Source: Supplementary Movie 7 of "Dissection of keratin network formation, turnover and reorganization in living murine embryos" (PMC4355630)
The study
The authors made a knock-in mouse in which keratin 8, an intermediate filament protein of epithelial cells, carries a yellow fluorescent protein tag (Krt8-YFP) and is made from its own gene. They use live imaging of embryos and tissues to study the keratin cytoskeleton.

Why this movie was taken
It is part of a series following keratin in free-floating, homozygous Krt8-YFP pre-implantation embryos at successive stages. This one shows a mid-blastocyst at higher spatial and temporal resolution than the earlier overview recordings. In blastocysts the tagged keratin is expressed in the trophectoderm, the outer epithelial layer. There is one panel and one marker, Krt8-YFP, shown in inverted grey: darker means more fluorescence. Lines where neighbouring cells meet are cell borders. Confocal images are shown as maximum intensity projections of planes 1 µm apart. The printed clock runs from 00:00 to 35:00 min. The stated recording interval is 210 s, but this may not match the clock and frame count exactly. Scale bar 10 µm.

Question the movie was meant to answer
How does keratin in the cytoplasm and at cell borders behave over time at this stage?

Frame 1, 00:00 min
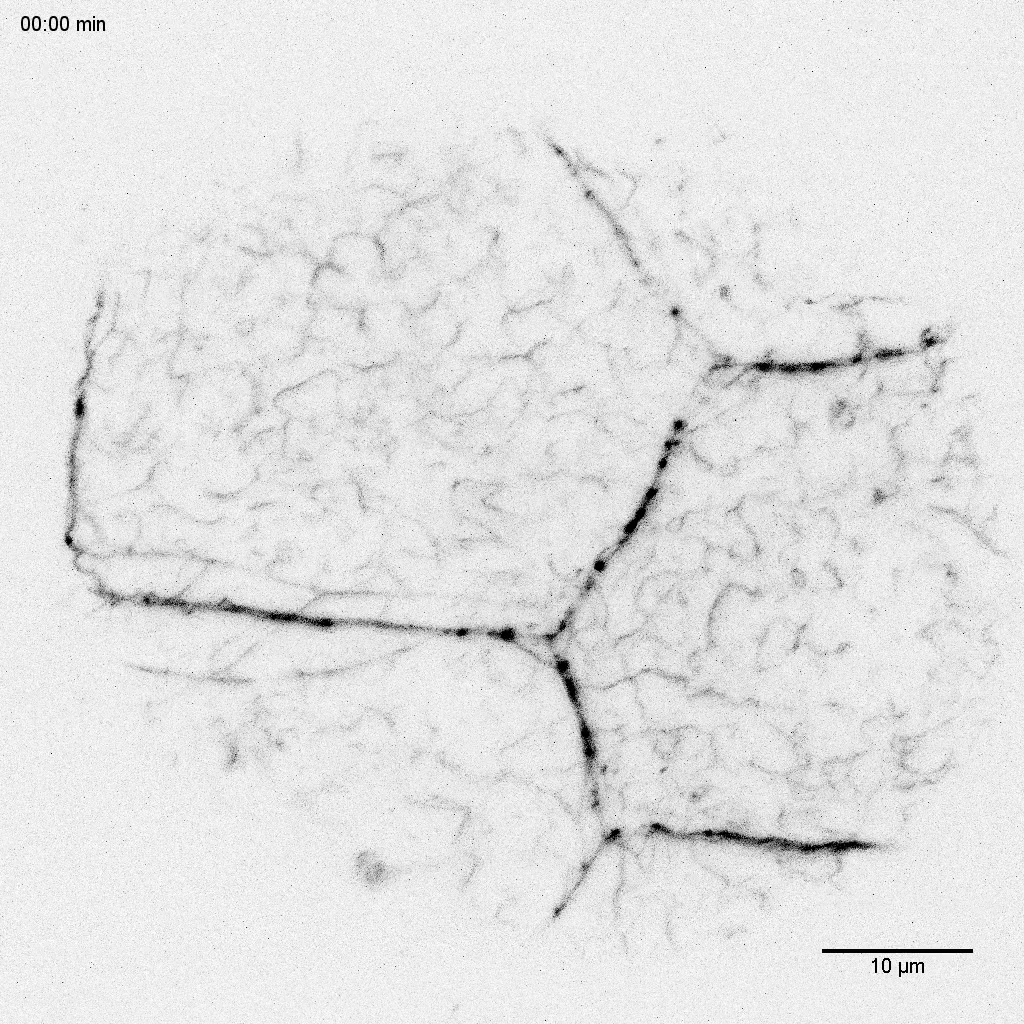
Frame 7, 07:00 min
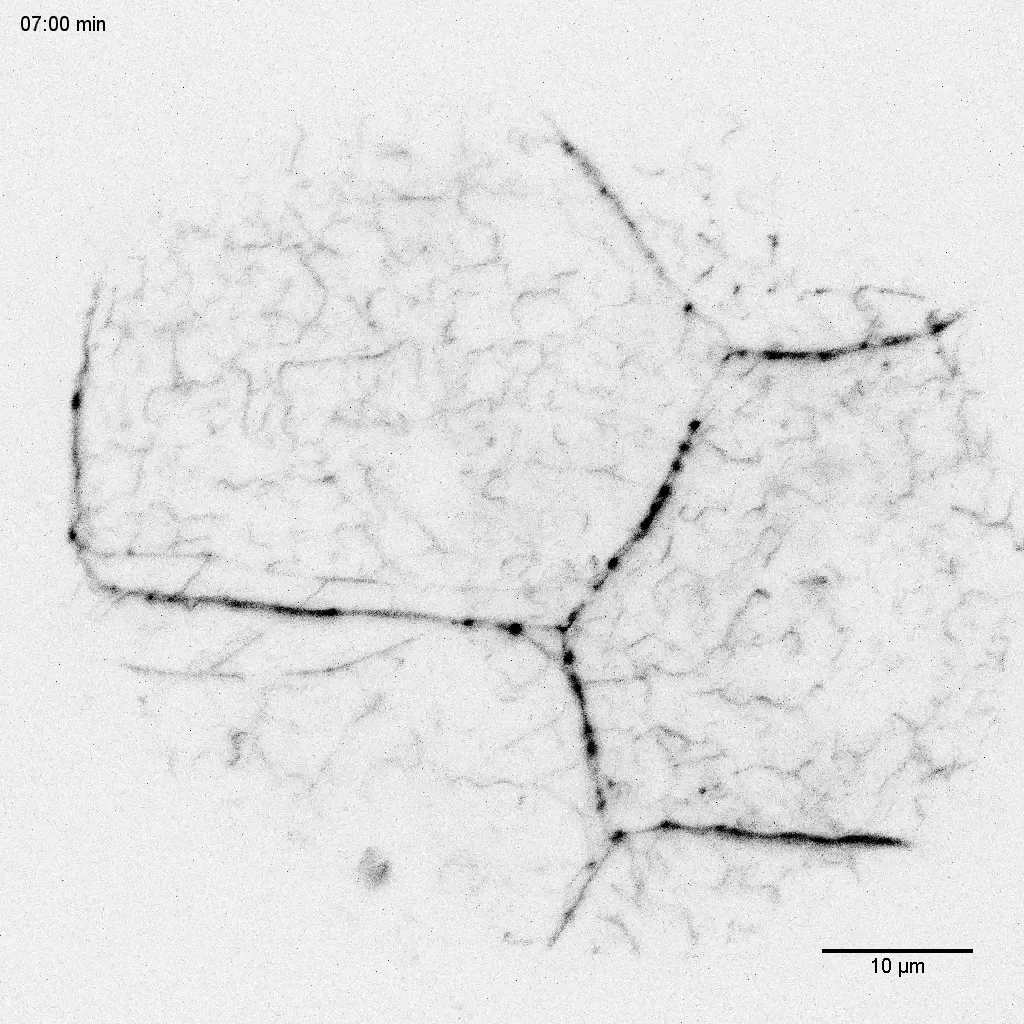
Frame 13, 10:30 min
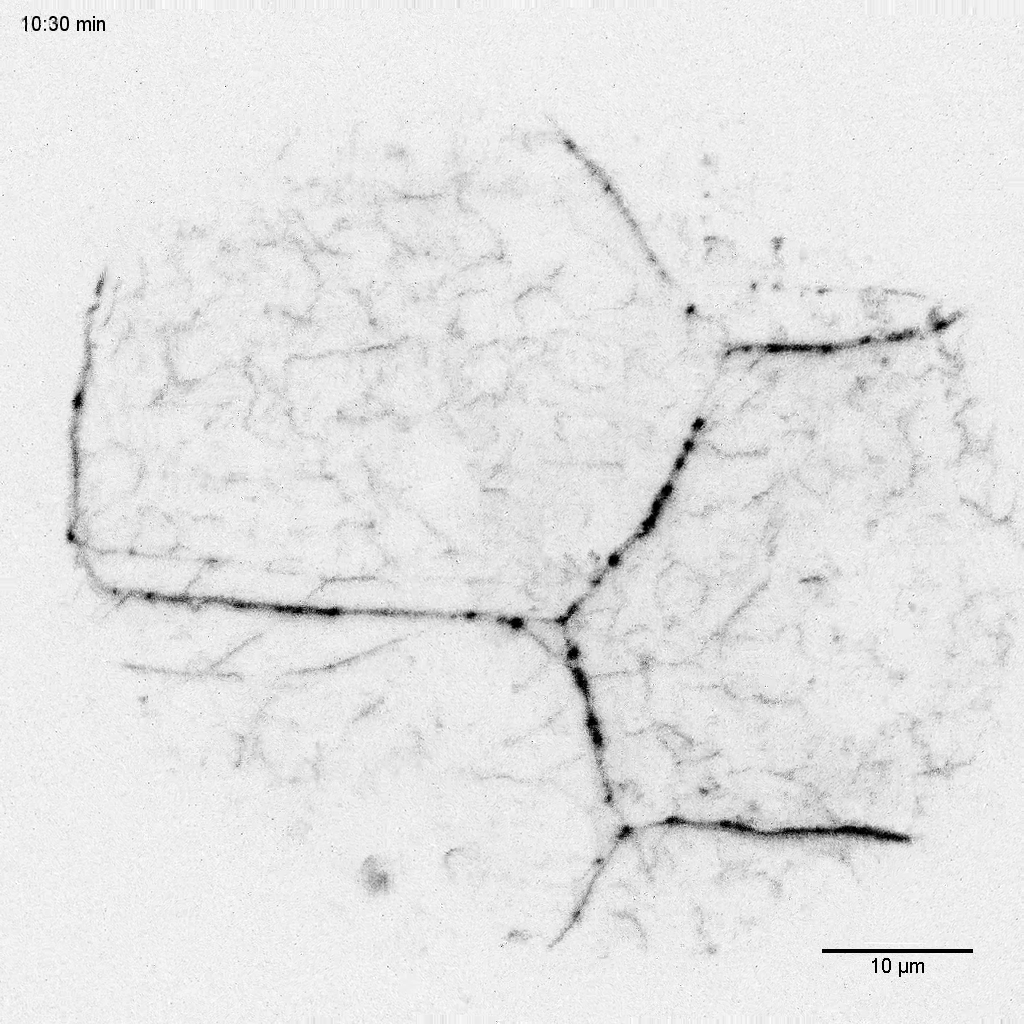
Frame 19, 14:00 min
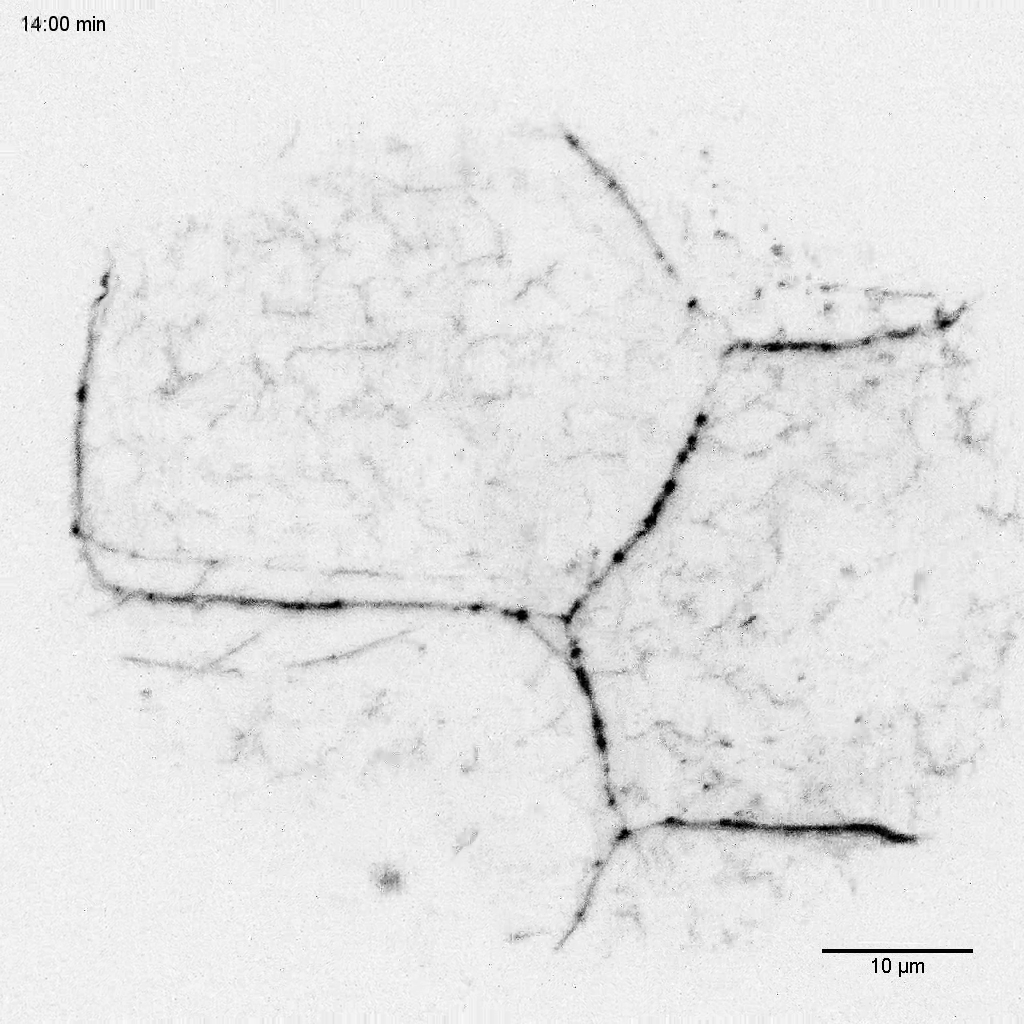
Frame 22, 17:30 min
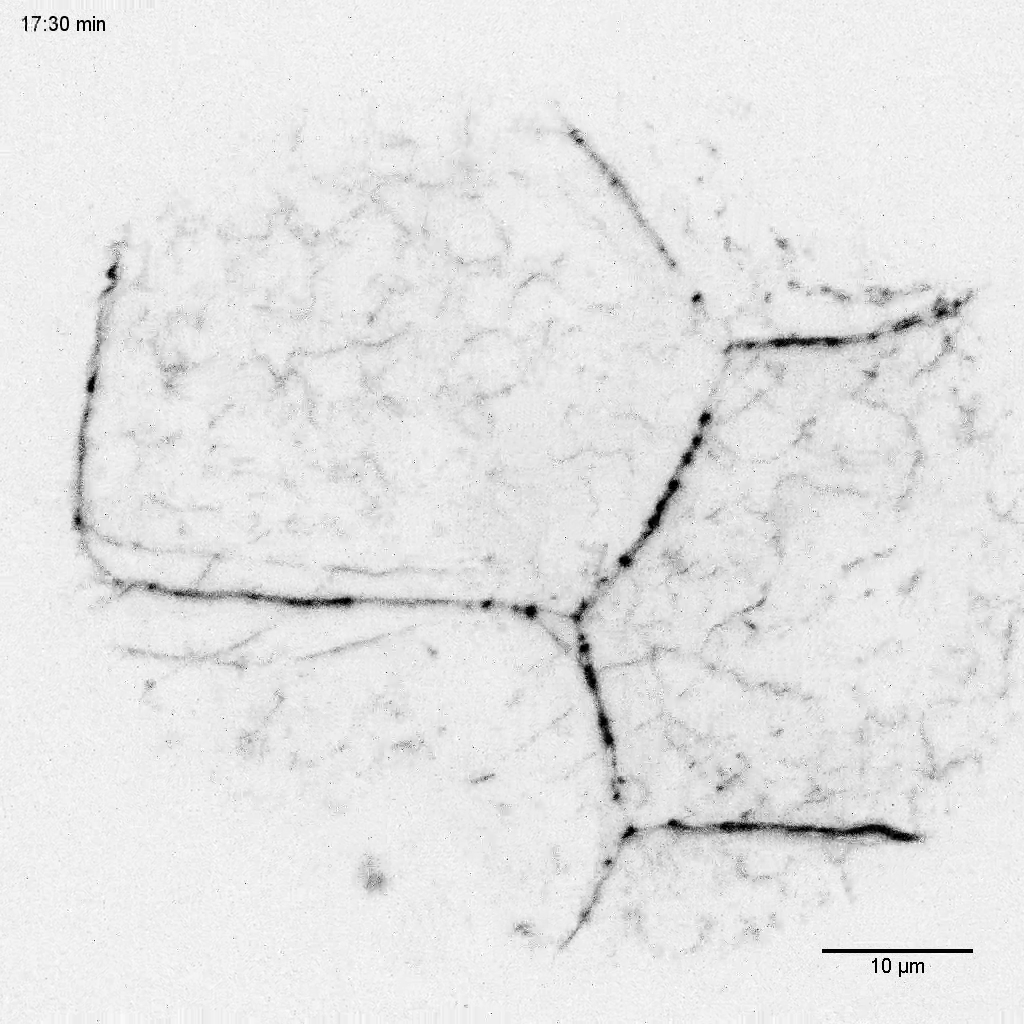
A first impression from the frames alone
One border lengthens and its keratin thins into separate dots. Seen: my estimate of corner-to-corner length rises almost steadily from about 13.8 µm at 00:00 to 14.6 µm at 10:30, 15.2 µm at 24:30 and 15.4 µm at 35:00, roughly 11%. The distance from the top dot to the large lower dot grows from about 5.4 to 6.4 µm. The keratin changes from nearly continuous rods to a thinner, more beaded row. The notes discuss shortening at the neighbouring border but not this stretch. Inference: the junction may extend faster than keratin is added, so fixed sites are pulled apart. This would make border keratin a readout of local junction strain. Rolling could also lengthen the projected border.

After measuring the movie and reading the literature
One border lengthens mainly at its keratin-poor ends
In one mouse blastocyst, one cell border looked about 12% longer after 35 minutes, but nearly all the extra length lies in its keratin-poor ends and the bright keratin dots in its middle barely separated, so the idea that stretching thins the keratin and pulls its dots apart is not supported.

The first reader saw a trophectoderm border lengthen and thought its keratin was being drawn out into separate dots. The lengthening is there in projection, on one border of one embryo. The drawing-out is not.

Two decisive tests cannot be run: there is no depth information and no membrane marker. So whether the border truly lengthened, and why, is untested.

The movie holds 11 distinct images. The distance between the two three-cell corners rises from 13.7 to 15.3 µm, +11.5%. Three other ways of placing the upper corner agree in sign, and leaving it out still gives +9%.

Border dots in this mouse coincide with desmoplakin, a desmosome protein, so they can serve as landmarks. From the top dot to the large lower dot the distance goes only from 5.99 to 6.15 µm, against the reader's 5.4 to 6.4. The gain lies in the keratin-poor ends: +26% next to the upper corner, +12 to 14% in the two lowest gaps.

The two ends behave differently. The upper corner recedes from the first dot of this border and nears dots on both other borders. That resembles the vertex sliding described in fly embryos, but the books do not balance: the local path shrinks from 7.83 to 7.38 µm, one side loses about twice what the other gains, and the angle opens. At the lower corner all three neighbouring gaps grow, which is not sliding. One corner tested in Movie 9 did not shift. So the shift is seen at one of two corners here and none of one elsewhere.

The keratin did not become measurably thinner and bead contrast shows no lasting trend. Signal per length did fall 18%, and an adjoining border kept its signal, which favours the reader; but a third border that did not lengthen lost 27%. Keratin is not shown to report junction strain.

Tilt of the embryo is the serious rival. One sphere fit predicted +10%, constrained fits at most +5%, or +6% with growth; none fitted well. Tilt alone does not readily explain a large change at the upper end beside little in the middle, but it could explain much of the lower end.

In Movie 9 dots on one border spread, five of six gaps by 7-23%, and on another the total did not change. The tracking can therefore detect spreading, and fixed spacing is not a rule.

The paper calls border fluorescence stable and measures no lengths, spacing or corners. What is left is a small, single-case lead.

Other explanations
1. Tilt or rolling of the embryo, possibly with flattening (about 35% as main cause; very likely a contributor). For: the central corner moves +53,-30 px but the lower corner +37,-1 px; one sphere fit gave +10.1% for corner-to-corner; the lower-corner pattern fits it. Against: that fit gave corner-D1 +5% (seen +26%), D1-D4 +7.5% (seen +2.6%), C-N7 +0.6% (seen -4.5%); 90 constrained geometries fitted to all landmarks gave -2.0 to +5.0% (up to +6.2% with growth). Fits leaving the lower border out predicted shortening. All fits are poor (about 10-15 px rms) with no depth data, so rotation is not excluded.
2. Uniform expansion (about 5%). Other borders run -4.5 to +7%; an affine fit gives one axis +6%, the other -3%.
3. Strain diluting and separating keratin (about 7%). For: per-length signal -18%; D4-D5 +14%. Against: dense dots keep spacing, width and bead contrast show no lasting change, a non-lengthening border dims more.
4. Tracking or identity error (about 3% for corner-to-corner length; likely the source of the reader's 5.4 to 6.4 µm).

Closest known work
Nearest: PMC6037471 (opened, passages). Drosophila germband vertices slide along cell peripheries; one interface shortens, its neighbour lengthens, total length conserved. Same: one corner gains on one border and loses on another. Differs: fly, neighbour exchange, many vertices with systematic tracking; here one corner, about 1 µm, keratin only, and the local path is not conserved (7.83 to 7.38 µm). Left as new: at most one possible example in mouse trophectoderm.
PMC7010626 (opened, passages): same Krt8-YFP mouse; border dots are desmosomal and become pearls-on-a-string; in HaCaT cells desmosomes and keratin move as a unit and can become more closely spaced. No corner or border-length measurement found in the passages read.
PMC13558057 (opened, passages): stretched epithelial domes lose keratin at tricellular junctions over tens of minutes to hours; inflating blastocysts named as an open case. Same: keratin-poor corners. Differs: imposed stretch, cytoplasmic network.
PMC9577410 (opened, passages): controlled stretching of desmosomes left as a future test. PMC12514153 (abstract only): force alters desmoplakin conformation.

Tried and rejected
Rigid sphere fits with and without growth and with the lower landmarks excluded: poor, unstable, often at bounds. Affine fit: residuals about 10-12 px. Bead contrast as evidence of separation: no lasting trend. Fluorescence loss as evidence of strain: a non-lengthening border dims more. Corner sliding as a general account: lower corner shows all three gaps growing; in Movie 9 one corner stayed put relative to its first dots (2.51 to 2.39 and 1.44 to 1.57 µm). Fixed dots as a general rule: Bb0 closes on Bb, 45 to about 29 px; in Movie 9 five of six gaps on one border grew 7-23% and the one nearest the corner shrank 27%. Line intersection for the lower corner: unstable (offset from its dot 0.18-1.42 µm), so the dot was used.

